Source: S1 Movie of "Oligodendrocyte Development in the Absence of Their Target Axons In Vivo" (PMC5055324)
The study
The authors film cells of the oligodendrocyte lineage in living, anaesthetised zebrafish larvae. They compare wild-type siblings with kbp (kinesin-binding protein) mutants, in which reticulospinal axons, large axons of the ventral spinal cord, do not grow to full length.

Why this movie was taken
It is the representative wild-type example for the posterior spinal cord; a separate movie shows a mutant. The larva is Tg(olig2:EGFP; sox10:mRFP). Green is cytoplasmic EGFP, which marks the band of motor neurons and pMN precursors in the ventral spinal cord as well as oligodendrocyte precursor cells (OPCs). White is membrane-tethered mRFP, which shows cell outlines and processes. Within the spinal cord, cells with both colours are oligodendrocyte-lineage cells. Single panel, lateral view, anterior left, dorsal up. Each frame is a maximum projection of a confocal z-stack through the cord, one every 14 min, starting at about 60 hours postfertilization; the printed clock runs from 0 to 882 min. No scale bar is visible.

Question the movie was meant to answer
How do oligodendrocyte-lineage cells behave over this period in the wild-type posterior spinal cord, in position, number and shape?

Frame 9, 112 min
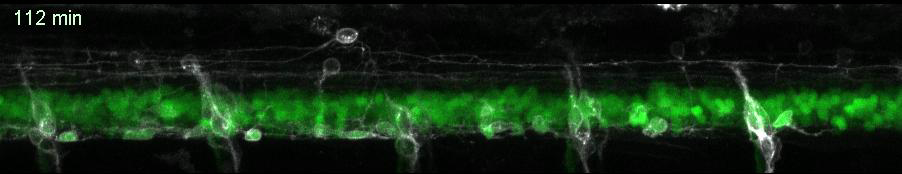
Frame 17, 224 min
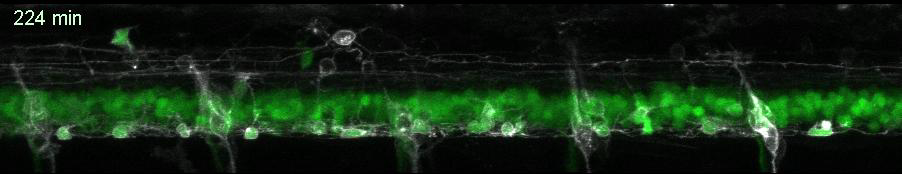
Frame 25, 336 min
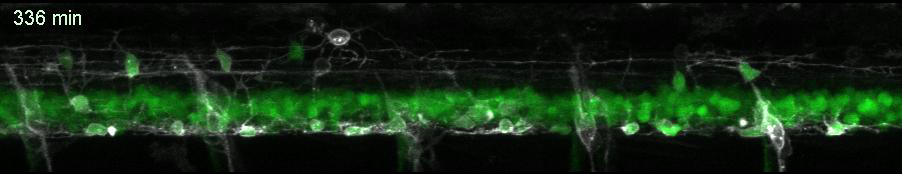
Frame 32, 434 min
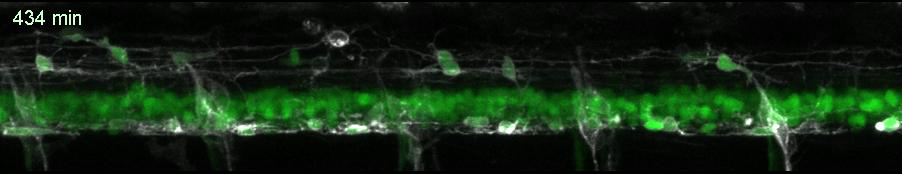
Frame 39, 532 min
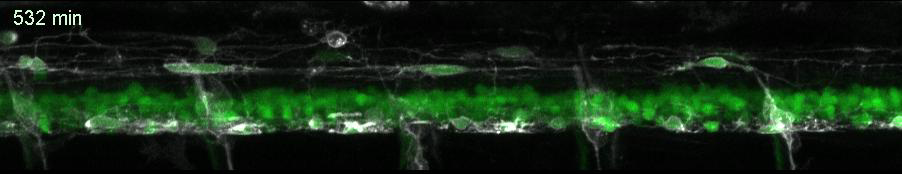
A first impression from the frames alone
An mRFP-bright membrane sphere stays almost fixed in the tissue while the OPC soma slides past it, so the cap is not always a rear cap. Seen: at 196 min bright membrane sits at the anterior-dorsal corner of the soma. At 224 min a compact sphere lies over its posterior half, ahead of the soma centre. From 224 to 294 min the sphere hardly moves along the cord while the soma slides posteriorly beneath it, leaving the sphere at its anterior end. By 322-350 min the sphere has shrunk into a curled process. Inference: at least this cap behaves like an anchored membrane store, or a swelling in a process that the soma passes, and not like membrane swept along by rear contraction. It may be membrane folded up when one process collapses and then reused. This is an exception to the simple rear-cap rule in the notes.

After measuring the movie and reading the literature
Bright membrane ball swaps ends on one cell
In one migrating glial precursor in a living fish spinal cord, a bright ball of membrane went from the front half of the cell to its rear, mostly because the ball slid backward while the cell moved forward, not because the ball was fixed in the tissue.

The first reader saw a real body and a real change of side, but the main movement is not as described. In the most posterior ventral precursor, a round membrane-bright body about 4.5 um wide (scale inferred) lies over the posterior half of the cell at 224 min and at its anterior end by 266-294 min. Relative to the soma it goes from 4.7 px ahead to 11.9 px behind in 70 min, and it shrinks steadily.

It is not fixed in tissue while this happens. The cord around it still drifts posteriorly by 1-4 px over this window. After correction, the body travels 8-10 px anteriorly from 224 to 266 min while the soma travels 5-7 px posteriorly. Only afterwards is it nearly still. An anchored store explains less than half of the change.

Where it comes from is less certain. At 210 min the body sits at the base of a posterior process that has dwindled at 224 min. When I measured this, process signal fell as ball signal rose, and the reverse followed, with steady reference regions. The loss covers only about 55% of the gain, however, and at 182-196 min both rose together. I favour collapse of one process into a ball that is moved rearward and taken back up, but this is inference from 14-min projections. The cap at 196 min may be a different body, since a 22 px jump and a remnant separate them.

How general is it? A secure swap occurs in 1 of 5 precursors with a body that I examined in this movie. Others, and this same cell later, carry ordinary rear caps that travel with the soma. A second precursor has a ball ahead of it that then stays nearly fixed for 154 min as the soma passes, but its connection to the cell is seen only in the first three frames, and it may be debris. The mutant movie gives 0 of 1.

The paper does not report such bodies; Figs 6-10 and S2 Table score positions, mitoses, deaths and differentiation. The nearest work I opened describes a swelling ahead of the nucleus and transient rear bulbs in migrating neurons; cultured precursors swell in front before moving. What is left is one in vivo example of a body changing from front to rear: a modest new case of familiar behaviour.

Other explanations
1. Anchored store passed by the soma (15%). For: nearly fixed at f20-f23. Against: 8-10 px rearward in tissue at f17-f20. The second OPC fits better: a ball ahead of the soma at f22 (x 743) stays at 743-749 to f33 (154 min), within 0-5 px of two drift estimates. But link signal is present only at f22-f24 (91, 88, 116 on the posterior side, which also faces the nerve-root cluster) and is mostly lower, 24-74, from f25, so it may be debris.
2. Rearward surface or cortical flow (20%, can coexist with process collapse). For: sphere goes back as soma goes forward. Against: dark gap between ball and soma at f17-f18; no cytoskeletal label.
3. Debris or another cell in another plane (10-15% for the target; about 50% for the second ball). Against for target: link to its process at f16 and soma-side link to f23.
4. New body each frame (10% over f17-f23; about 50% across f15-f16).
5. Mitosis or death (under 5%): soma stays single to f38; Fig 8 shows a central furrow.
6. Residual registration drift: real, 1-4 px against a 17 px change of offset, so not the cause.
Figures overlap and need not sum to 100.

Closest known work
Nearest: PMC3062553 (passages opened). Migrating SVZ neurons form a dilation ahead of the nucleus, the nucleus moves into it, and transient bulbs of membrane and cytosol at the rear usually resolve quickly. Same: front swelling, soma advance, transient rear bulb. Differs: neurons in Matrigel; the dilation is entered, and no bulb is followed from front to rear in the passages read. Left as new: one OPC in vivo in which one body changes from front to rear.
PMC3648797 (passages opened): cultured OPCs swell about 15% at the soma front before fast movement. Differs: soma volume, not a bright ball.
PMC8473979 (passages opened): zebrafish OPC tracking with cytoplasmic olig2:egfp; no membrane bodies in the passages read.
PMC4181976 (passages opened): zebrafish OPC processes retract on contact; no retraction ball followed in the passages read.
PMC5532600 (search abstract only, a check, not opened): swelling in migrating cortical neurons.

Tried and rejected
Drift alone: too small. Threshold dependence: none material. Mitosis: no division. EGFP content of the ball: undecidable, near saturation and low-resolution colour. Automatic bright-blob list (first version failed) does not distinguish caps, myelin and nerve-root cells, so no rate was taken. Second-OPC soma tracking after f28 was contaminated. Constant total red in the cell window was dropped as evidence: it is weak under saturation and projection.

